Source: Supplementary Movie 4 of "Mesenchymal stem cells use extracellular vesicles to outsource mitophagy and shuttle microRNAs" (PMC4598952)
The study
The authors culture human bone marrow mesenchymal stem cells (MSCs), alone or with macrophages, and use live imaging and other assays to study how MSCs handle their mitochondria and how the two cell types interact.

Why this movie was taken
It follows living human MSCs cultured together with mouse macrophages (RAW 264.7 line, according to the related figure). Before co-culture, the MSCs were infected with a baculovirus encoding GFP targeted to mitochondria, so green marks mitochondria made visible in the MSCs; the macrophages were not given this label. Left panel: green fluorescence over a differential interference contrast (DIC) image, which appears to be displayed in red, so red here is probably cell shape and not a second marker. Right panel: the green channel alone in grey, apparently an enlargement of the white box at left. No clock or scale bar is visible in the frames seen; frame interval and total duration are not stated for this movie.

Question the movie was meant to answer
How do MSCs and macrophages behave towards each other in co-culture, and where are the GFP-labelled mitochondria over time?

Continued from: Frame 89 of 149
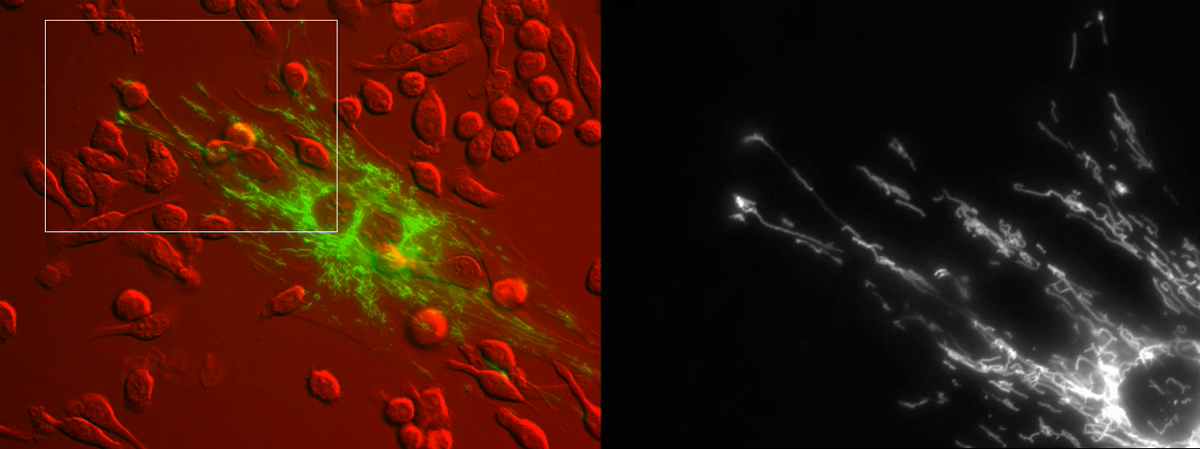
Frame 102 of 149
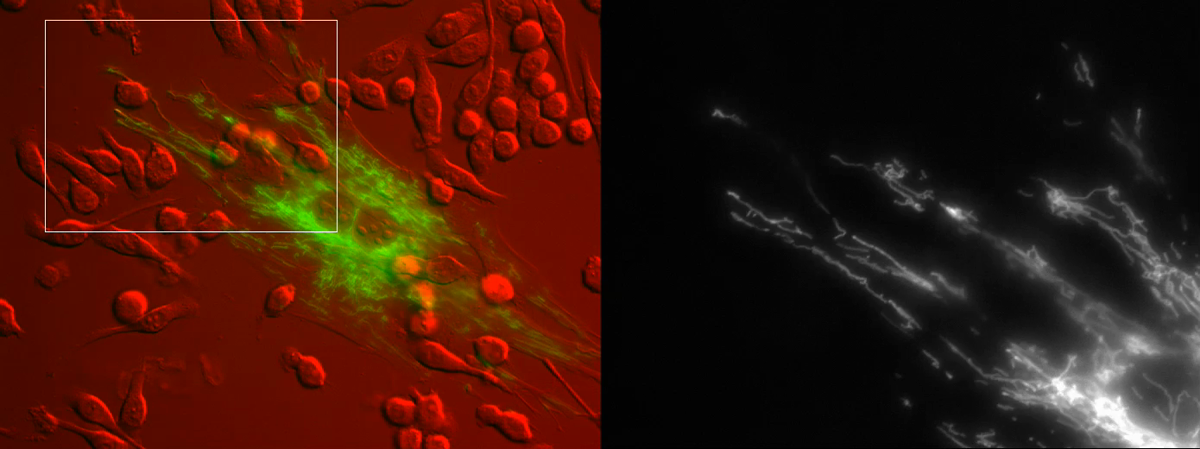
Macrophages divide on the MSC while it keeps threading mitochondria past them. Beside the MSC's lower margin, a large spherical macrophage pinches into two between frames 91 and 93; one daughter moves inward over the MSC and acquires mixed signal next to the perinuclear macrophage, as overlap would produce. On the broad extension, a second large rounded macrophage elongates and separates into two smaller cells by about frame 97. Their mixed signal follows the mitochondria they lie over, so it need not mean uptake. Division on the MSC adds to local crowding, beyond arrival from outside.

The band beside the lodged macrophage blurs, breaks, then rejoins into a continuous bridge that stays blurred while neighbouring threads remain sharp. Focus alone is therefore unlikely, reviving the raised-ridge idea I had weakened: macrophages probably lift or squeeze this strip of cytoplasm without closing it to traffic.

The compact tip tuft opens into two long parallel files, so it is again a transient gathering. The smaller cluster loses its clear link, then reappears as a short thread farther out with a faint trail, consistent with outward transport.

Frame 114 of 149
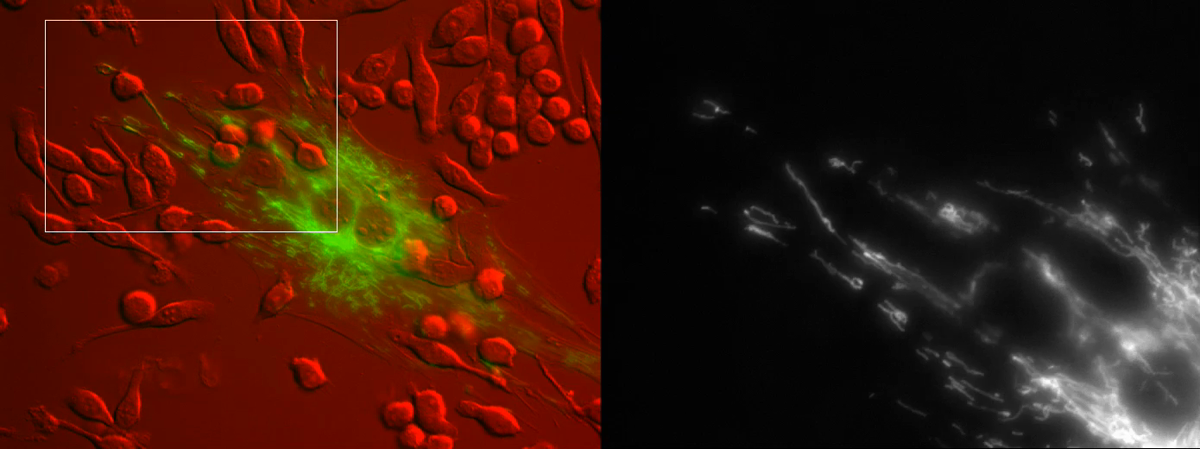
The MSC is losing continuity along the strip between its macrophage-occupied voids. The bridge persists for a while, then its outer link disappears, leaving a blunt, blurred bundle rooted in the perinuclear pool and a separate compact clump farther out. Meanwhile the adjoining void becomes rounder and a faint mitochondrial arc curves around its outer rim. The lodged macrophage stays flat and spread, with a visible nucleus, so a change in its footprint, or MSC cytoplasm drawing back around it, is likelier than rounding up. I said the strip stayed open to traffic; mitochondrial continuity there has now failed, though the membrane may still be continuous.

Along the outer flank, rods align into two long files, one reaching toward the tip macrophage. The lower file then quickly becomes short, curled pieces, consistent with fission or recoil after tension is released. Mitochondria lie on both sides of the tip macrophage, suggesting an MSC process passes beside or beneath it.

Macrophages near the bridge largely lose their mixed signal as mitochondria shift, and the second perinuclear macrophage moves off the brightest region. Both favour overlap; transfer remains unproven.

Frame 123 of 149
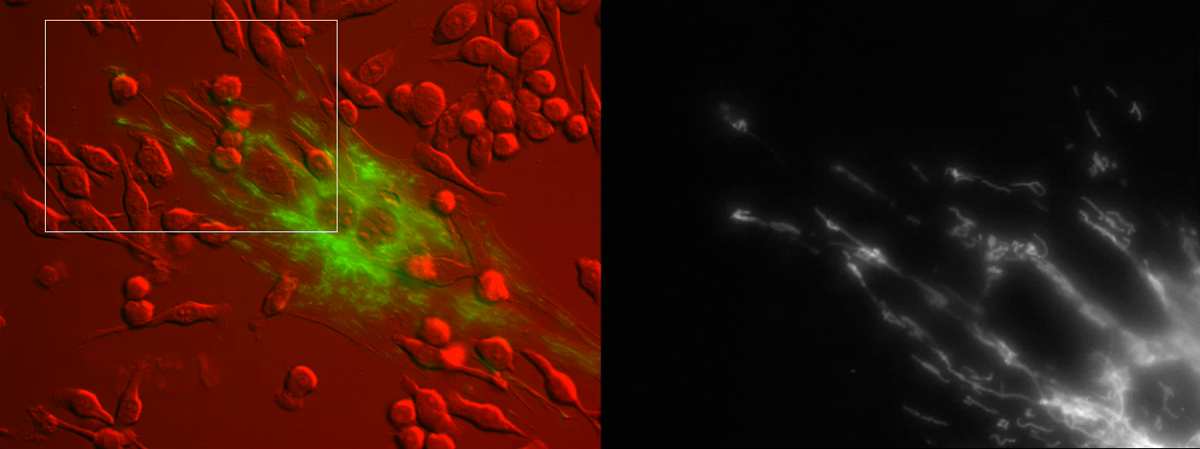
The MSC restores the mitochondrial link I had reported as failing. The blunt bundle between the voids lengthens outward from the perinuclear pool, meets the detached clump and stays joined, so the cytoplasmic strip probably never closed. Outward microtubule-based transport could rebuild it, with fusion or mere end-to-end contact completing the line. The link then becomes a row of small loops and beads across the void's outer end, perhaps coiling or local fission. The void lengthens along with the lodged macrophage, which remains flat, again tying the void's shape to that cell.

On the outer flank, curled pieces realign into long files rooted near the nuclei. A thread advances almost to the tip macrophage, then quickly breaks and recedes, leaving a compact, blurred cluster at that cell's edge; uptake remains unproven. A macrophage over the extension gains and then largely loses mixed signal, again favouring overlap.

Away from the MSC, a large round macrophage elongates at frame 118, pinches at its middle at 119 and forms two rounded daughters by 120. This is cell division, so proliferation adds to macrophage crowding off the MSC too.

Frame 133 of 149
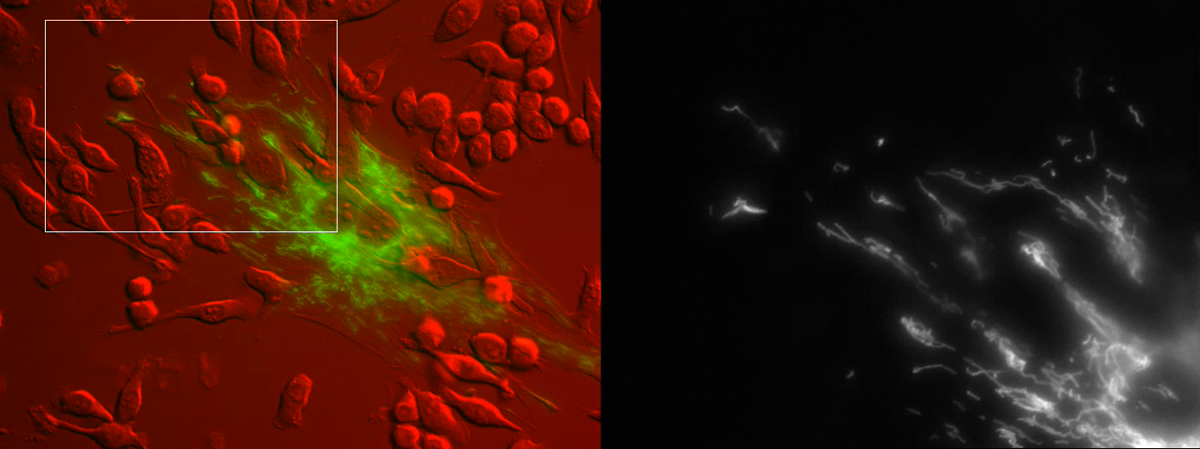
Another macrophage flattens over the MSC, while the MSC breaks one mitochondrial strip into local gatherings and joins threads elsewhere. Between about frames 124 and 132, a small rounded macrophage at the MSC's margin spreads into a thin sheet reaching inward beyond the neighbouring void. GFP along its path falls by roughly 40%, and the mitochondria part to either side, much as they did around the lodged macrophage. On its inner side, separate pieces join into a long file whose inner end loses its visible link to the perinuclear pool, probably because the sheet displaces cytoplasm there.

At the outer end of the lodged macrophage's void, the looped row first arches, then splits: one part rounds into a detached clump that later dims and blurs, while the strip shortens, ends in a hairpin and finally a bright tuft nearly separated from its base. Local fission and inward transport, or retraction of cytoplasm around the macrophage, could do this. Blurring leaves the clump's fate unclear.

At the tip, a thin thread briefly joins the cluster beside the macrophage to the shaft, forming a fork with the tuft's thread. Both links then break. This fits a branched MSC process and weakens the uptake reading I left open there.

A rounded macrophage beside the MSC's opposite extension shows mixed signal, but overlap cannot be excluded.

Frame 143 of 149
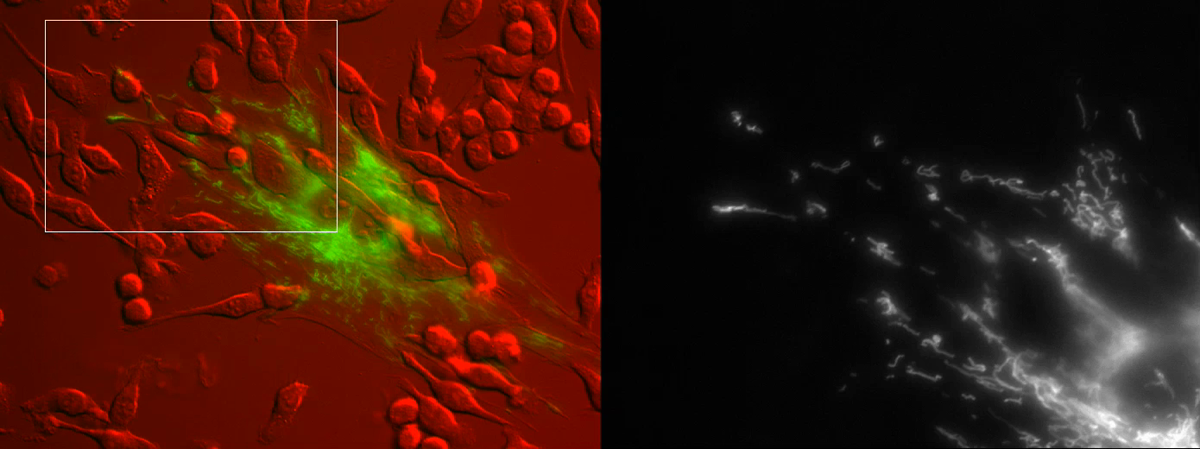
The MSC shortens many mitochondria across its broad extension, while still keeping threaded routes to the tip. Files on the outer flank first lengthen and join, then quickly give way to separate clumps and curled rods. Beyond the neighbouring void, a drawn-out bundle loosens over the same period into a field of short, bent pieces, some with loops. This points to fission outpacing fusion, perhaps with loss of tension along the tracks; earlier reversals mean it need not signal damage.

The strip between the voids behaves differently. Its nearly detached tuft reconnects and later unfolds outward, so that separation was reversible. Its inner end blurs while nearby pieces stay sharp, probably because cytoplasm there is lifted.

At the tip, a thread again links the small cluster toward the shaft, then breaks up. The main tuft stretches into a tail running inward.

The perinuclear macrophage elongates, with mixed signal confined to the part over bright mitochondria. Another macrophage gains mixed signal where its end meets the MSC margin; overlap remains likely, and transfer unproven.

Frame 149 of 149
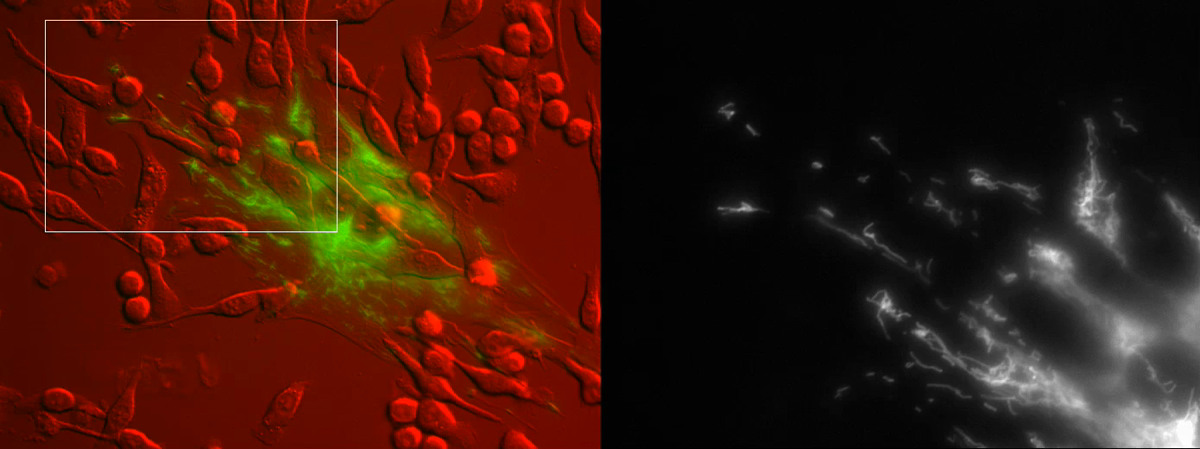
The MSC reassembles the mitochondria it had just shortened, so that fragmentation was again reversible. Beyond the neighbouring void, short bent pieces draw into a dense mesh, which narrows and sends a thread outward. Gathering along shared tracks, outward transport and fusion could all contribute, though crowded tubules mimic fusion. On the outer flank, longer threads return among short rods.

In the strip between the voids, the outer tuft rounds up and the inner knot brightens, then dims. A curled thread briefly reaches from the tuft to the clump across the void's end, then disappears. The tip tuft's tail likewise meets a long inward file before parting, leaving a shorter tuft.

The perinuclear macrophage rounds up, still mixed over bright mitochondria. On the extension, a spherical macrophage develops a cleft and two lobes by frame 148, probably the start of division. The movie ends with the MSC's mitochondria still dynamic and transfer unproven.

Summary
A human MSC, apparently with two nuclei, keeps a dense mitochondrial pool around them and supplies distant processes with mitochondria, probably along microtubules, while apparent fission and fusion reset their length. Times are frame numbers because the interval is unknown; the mitochondrial pattern changes strongly within two or three frames, so links between individual mitochondria are partly inferred. At frame 1, rods and long threads reach the cell's periphery among mostly rounded macrophages. By frame 42, macrophages have attached, spread and crawled onto the MSC, and its mitochondria lie in lanes separated by mitochondria-poor gaps. By frame 60 a macrophage flattens across the base of the broad extension, and by frame 68 an oval void matches it, probably because it displaces or lifts MSC cytoplasm. Mitochondria rebuild a strip beside it around frame 80, lose continuity by 114, restore it by 123 and partly break it again by 133. A marginal macrophage spreads over the MSC around frames 124–132, and mitochondria part around it too. Files shorten widely by 143, then partly re-form by 149. Macrophages increase by arrival and by division (frames 91–93, 95–97 and 117–120). The MSC remains attached, with mobile mitochondria, although its centre is more blurred late in the movie.

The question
The movie answers it partly. Macrophages settle beside and over the MSC, elongate, flatten, divide and linger there, while the MSC rearranges its mitochondria around them (frames 42, 60–80, 124–133); this does not establish attraction, since macrophages also crowd elsewhere. Most GFP-labelled mitochondria stay in the perinuclear pool and MSC processes, with small groups at the tips beside macrophages throughout (frames 1, 80, 149). Mixed signal in macrophages usually follows underlying mitochondria and often fades when either moves (frames 7–22, 42–52, 114–123); one clump within a macrophage's outline kept its place as the cell slid past (frames 78–89). The best candidate for uptake is a mitochondrial spot at a macrophage's edge on the narrow process, which faded to about a quarter between frames 45 and 63 while neighbouring threads did not. Macrophages clear of the MSC show no GFP spots, unlike those in the study's Supplementary Movie 5, where the display was boosted. Because GFP is quenched in lysosomes [PMC6961211], this absence does not exclude uptake: transfer is neither shown nor excluded.

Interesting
First, mitochondria-poor voids open where macrophages flatten on the MSC (frames 58–68 and 124–133), while a blurred strip persists between them (frames 68–149). Macrophages may indent or lift the MSC and confine its organelle traffic. I am confident of the spatial match and timing, less so of the cause; confocal stacks with membrane and microtubule labels, or beads replacing macrophages, could test it.

Second, small mitochondrial groups persist near MSC tips against macrophages, repeatedly losing and regaining thread-like links (frames 42–89, 133–149), and one such spot faded selectively (frames 45–63). They could supply local energy or calcium buffering, or be poised for release. Persistence and fading are clear, function and fate speculative; an acid-stable mitochondrial label with a macrophage membrane marker would show whether a fading group has been engulfed.

Third, mitochondria shorten and then lengthen again, near the nuclei by frame 28 and across the extension by 143–149. This could reflect reversible fission driven by contact or tension, normal turnover, or imaging stress. I am confident of the reversals, not the trigger; MSC-only controls, lower light and Drp1 inhibition could separate these.

